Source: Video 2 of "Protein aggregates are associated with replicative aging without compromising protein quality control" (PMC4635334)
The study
The authors film budding yeast (Saccharomyces cerevisiae) as mother cells age and divide, using fluorescently tagged chaperones to mark aggregated proteins, and test how chaperones affect the aggregates, their inheritance at division and lifespan.

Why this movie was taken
It belongs to the part on how aggregates are shared between mother and bud at division. The cells are hsp104Δ hsp42Δ double mutants, lacking the protein disaggregase Hsp104 and the small heat shock protein Hsp42. They express Ssa1-GFP, a tagged Hsp70 chaperone used here as the reporter of protein aggregates. Two panels show the same field: left, apparently a transmitted-light view with the printed clock; right, apparently the Ssa1-GFP fluorescence in inverted grey (dark means more signal). The clock runs from 0 to 69 min over 70 frames, so about 1 min per frame. Live imaging was at 30 °C, generally as z-stacks with 0.5 µm spacing; how this movie was projected is not stated. No scale bar is visible in the frames seen.

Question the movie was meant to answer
In cells without these two chaperones, how is the Ssa1-GFP signal distributed between mother and bud during division, and does it move between them?

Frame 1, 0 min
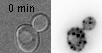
A budding yeast mother is supplying a large bud through a narrow neck, which lets cytoplasm pass until cytokinesis closes it. Misfolded proteins in this cytoplasm are bound by Hsp70, and Ssa1-GFP reports both the soluble chaperone, as a diffuse signal, and the chaperone gathered on aggregates, as foci. In wild-type yeast, Hsp42 helps collect misfolded protein into a few deposits, and Hsp104 works with Hsp70 to pull proteins back out of them. Other work shows that aggregates tend to stay with the mother, though whether by tethering to organelles or by slow diffusion through a narrow neck has been debated. With both chaperones missing, the movie tests whether foci still stay put or cross the neck.

At the start, the mother holds a dozen or more foci of uneven size, many near the cell edge and around a paler round region that is probably the vacuole, also visible in transmitted light. The many separate foci fit poor consolidation and clearance, although there is no wild-type cell here for comparison. The bud already carries a few foci of its own, so it is not aggregate-free; one frame cannot tell whether they formed there or came from the mother. Its size suggests that the cell is well into the budding cycle.

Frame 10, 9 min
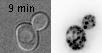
Ssa1-GFP foci are becoming more numerous in both compartments, and one focus in the bud visits the neck and settles beside it. At 0 min the bud has a focus on its near edge; at 1 min a strong focus is already on the bud's neck side, at 2 min it sits at the junction, and from 3 min it is on the bud side again, where a strong focus stays through 9 min. A focus that is in the bud both before and after reaching the junction is most simply the bud's own, sliding toward the neck and back. Arrival from the mother before 1 min cannot be excluded, because identity between minutes is inferred. Either way, foci here move over minutes.

The bud goes from about four strong foci to about seven, while the mother goes from about 16 to 17-20, crowded along her edge and around the probable vacuole. The bud's total signal also rises by roughly a fifth. A rise on both sides suggests that misfolded protein is being gathered locally, and not merely handed over; without Hsp104, clearance is probably slow. Foci shifting through focus could account for some of the increase. The bud has barely grown, and separation is not evident.

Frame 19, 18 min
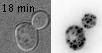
The Ssa1-GFP foci keep rearranging within each compartment, but none can be followed across the neck. In the bud, the strong focus beside the neck at 9 and 10 min is joined by others just inside by 12 to 14 min. Several foci then gather nearer the bud's centre, while one remains on the neck side. In the mother, foci merge into a large patch on the flank at 12 min, which is resolved into separate foci by 14 min. That looks like temporary crowding or overlap in depth, not lasting fusion, and fits poor consolidation without Hsp42.

A mother cluster repeatedly lies close to the neck, including at 18 min, so proximity alone does not bring obvious transfer, although a quick crossing between frames could be missed. Foci still avoid the paler, probable vacuole, which probably confines them to the surrounding cytoplasm. Their number now holds at the raised level, about 19 in the mother and nine in the bud, with minute-to-minute fluctuation. The early build-up was therefore not a passing flicker, but it has levelled off, as if assembly and loss of foci are now roughly balanced. Growth and separation remain unapparent.

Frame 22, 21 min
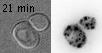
The two cells are probably separating. After cytokinesis closes the neck, yeast enzymes digest the septum and the daughter can swing loose. Here the daughter-sized bud stays in place through 19 min, then pivots between 19 and 21 min from a small point of contact to lying along the mother with a flattened face, while the mother's long axis tilts. A push from the surroundings could also bend a still-joined pair.

If this is separation, the cytoplasm was probably sealed some minutes earlier, so the lack of crossings I noted up to 18 min may reflect a closed neck rather than poor transfer of foci.

No Ssa1-GFP focus bridges the paler gap at 20 and 21 min, and both cells keep many foci. The strong cluster at the mother's far end persists and shifts with her tilt, so some movement is whole-cell rotation. Smaller foci still rearrange each minute, including near the bud-facing side.

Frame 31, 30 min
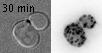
The mother is probably starting her next bud, right beside the site where the first daughter formed. A small dark spot appears on her edge at that junction from 24 min, darkens and widens until about 27 min, and then holds as a compact knob to 30 min. Haploid yeast usually bud next to the last division site, and mothers typically re-bud soon after cytokinesis, so this supports the separation I inferred at 21 min. A trapped particle or a change in the septum remains possible until the knob enlarges.

If it is a bud, it opens a new route for inheritance. Diffuse Ssa1-GFP begins to build up there from about 28 min, with no clear focus inside, as expected if soluble Hsp70 enters with the first cytoplasm. Foci crowd the mother's cytoplasm nearby.

Large clusters in the mother at 26 to 28 min give way to many smaller foci by 30 min, some over the formerly pale region, so the probable vacuole may have shifted or changed shape. The daughter's foci also rearrange, but none visibly crosses between the cells.

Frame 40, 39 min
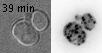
The mother has a new bud, which confirms the knob I noted at 30 min. The diffuse Ssa1-GFP that was already faint there at 30 min strengthens each minute beside the daughter, and by 36 min it fills a small rounded body. Between 36 and 38 min the daughter swings away, but this body stays beside the mother, so it is probably hers. The growing bud may have pushed the daughter aside, and such free movement strengthens the case that those two have separated.

The bud's signal is mostly diffuse and much weaker than the mother's, as expected if soluble Hsp70 flows in with new cytoplasm while most foci stay behind; its small depth also lowers the signal. From 37 min it has a small darker spot, off-centre on the side away from the daughter, which persists through 39 min. This is probably a first small focus, present almost as soon as the bud can be made out, but whether it was inherited or formed there is unknown.

The mother's foci still crowd and scatter from minute to minute without lasting consolidation, and I cannot follow any into the bud.

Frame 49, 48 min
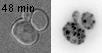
The mother's new bud is growing and shares open cytoplasm with her: by 48 min it is larger and tapers into her, and diffuse Ssa1-GFP continues through the neck. The faint spot I noted at 39 min becomes a clear focus near the bud tip at 42 min, and a focus remains in the bud through 46 min. At 46 min a second, small focus appears between it and the mother, at or near the neck.

This is the best candidate yet for transit, but its direction is unknown. It could have come from the mother, or the bud. By 48 min neither focus is distinct in the bud, while strong foci lie just inside the mother. Return to her is possible, as are Hsp70 release or drift out of focus.

The mother stays crowded with foci. The separated daughter drops to one strong focus and a few weaker ones, perhaps by merging. Her foci also faded at 42 min and recovered, so this is not yet evidence of clearance.

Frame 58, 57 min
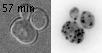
An Ssa1-GFP focus has probably passed from the mother into her growing bud, the strongest sign of transfer so far. At 48 min the bud has no distinct focus and strong ones lie just inside the mother; at 49 min a weak spot reaches into the neck, at 50 min a strong one sits in it, at 51 min one is at the bud's base on the flank facing the daughter, and at 52 to 53 min one lies deeper along that flank. At 54 min signal spreads across the bud tip and at 55 min a compact, strong focus is there, fading by 56 min. That may be the same focus carried from neck to tip in about five minutes, but weaker spots were already near the tip at 49 to 53 min, so it could be another one. Identity between minutes is inferred, and re-emergence within the bud also remains possible.

Traffic may run both ways: at 57 min a compact focus is again at the bud side of the neck, facing a weaker one at the mother's edge, while the rest of the bud is mostly diffuse. It could be leaving or arriving. An open neck and small, mobile aggregates would allow either, yet most foci remain in the mother.

The separated daughter again shows several foci, so her drop at 48 min was not lasting merger into one. They are fewer than the eight or so strong ones she had up to about 40 min, so slow loss is possible.

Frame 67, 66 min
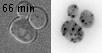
The growing bud now holds several aggregates of its own while the mother keeps most of hers, so her retention is leaky rather than absolute. The focus at the neck at 57 min is indistinct at 58 min, but at 59 min a strong focus lies at the bud's base, at 60 min one is on its neck-side flank and at 61 min one is farther in, with others on the opposite flank. Entry is therefore more likely than return to the mother, though local assembly or foci coming back into focus could also contribute.

At 63 min a weak bridge of Ssa1-GFP with a faint spot spans the neck, evidence that the cytoplasm is probably still continuous, while the bud's flank carries a strong focus. At 64 min that flank focus is gone and one lies at the bud's base, strong by 65 min. It could be the flank focus sliding toward the neck or a new arrival from the mother. By 66 min the enlarged bud has strong foci at its base and tip, so those inside are not held in one place.

The mother's foci look sparser at 66 min, but only after crowding again at 64 min, so neither clearance nor substantial export is shown. The separated daughter's foci also keep fluctuating.

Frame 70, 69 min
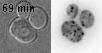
The bud keeps its aggregates mobile even beside the neck. Its basal Ssa1-GFP focus dips into the neck region at 67 min, is back inside the bud and weaker at 68 min, and is gone from the base by 69 min, when two foci lie close together nearer the tip. Those tip-side foci were already present at 67 and 68 min, so the basal focus need not have joined them; it may have moved deeper, dissolved or left the focal range. Return to the mother cannot be excluded, because she has a strong focus facing the neck at 69 min, but a similar one was already close by at 68 min.

The mother's strong foci on the flank away from the daughter fade by 69 min. Across the cell she now shows about 10 strong foci, against 16 to 18 for most of the movie. Drift out of focus, loss to the bud or release of Hsp70 into the soluble pool could each contribute, and three minutes are too few to call it clearance. Her vacuole-like outlines also change.

The movie ends with foci in all three cells. Mother and bud probably exchange some while the neck is open, but the mother still holds most of them, without lasting consolidation. Without wild-type cells here, the mutations' contribution cannot be judged.

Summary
Yeast mothers pass cytoplasm to their buds through a narrow neck until cytokinesis closes it. Ssa1-GFP, an Hsp70, marks misfolded protein as foci and its soluble pool as diffuse signal. At 0 min the mother has about 16 foci and her large bud about five. By 9–18 min both hold more (about 19 and nine), and these shift every minute, crowding and scattering around the probable vacuole without lasting consolidation. The bud pivots at 19–21 min and swings away at 36–38 min, so it has probably separated; the neck may have closed before 18 min.

The mother starts a new bud at about 24 min. Diffuse Ssa1-GFP enters it from about 28–30 min, and a faint spot is present from 37 min. A focus probably enters from the mother at 49–53 min and another at 57–61 min. At 69 min two foci lie near the tip. By then strong foci are fewer in the mother (about 10) and the daughter (about four), though the mother still has most.

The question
The movie answers this partly. Distribution is clear: all compartments contain Ssa1-GFP, and the mother keeps most foci while her new bud begins with diffuse signal and one faint spot (37–39 min) and later contains several foci (60–69 min). Movement into that bud is probable: strong foci are just inside the mother at 48 min, one is in the neck at 50 min, at the bud's base at 51 min and deeper at 52–53 min. A second runs from the neck at 57 min to the bud's base at 59 min and its flank at 60–61 min. Inside the bud, foci move both toward and away from the neck; return to the mother is possible but never clear. No crossing was followed between the mother and first bud: the focus at their neck at 2 min was on the bud side at 1 min and from 3 min. For contrast, the study's Video 1 shows an aged cell with Hsp104-mCherry whose single focus stays with the mother for at least 225 min, but its reporter, genotype and frame interval differ, so the mutations' effect cannot be judged from the pair. One-minute gaps, unknown projection and no matched wild-type comparison limit the answer. The tag itself can also promote deposits: Ssa1-GFP is partly impaired and forms foci under mild stress (PMC10454418).

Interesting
Foci increase early, then become sparser: the daughter goes from about four strong foci at 0 min to eight at 18–39 min and four at 69 min. From 18 min her total signal stays nearly constant while her area grows by about a fifth, so bleaching alone does not explain the loss; Ssa1-GFP may be returning from foci to the soluble pool without Hsp104. Clipping of the brightest foci and focus drift weaken this. Confidence is low to moderate. Test by varying light dose, measuring unclipped z-stacks and adding a proteasome inhibitor.

The mother rebuds by about 24 min, beside her last division site, while the daughter enlarges but remains unbudded at 69 min. This fits axial budding and the longer G1 of smaller daughters (PMC2756959). Confidence is moderate for one pair. Test with bud-scar staining and a Whi5 reporter.

The new bud has a paler area next to its foci at 69 min. It could be an inherited vacuole, making foci move with organelles rather than by diffusion alone. Confidence is low. Test with vacuole and mitochondrial markers, fast 3D tracking, and a vacuole-inheritance mutant such as vac17Δ.

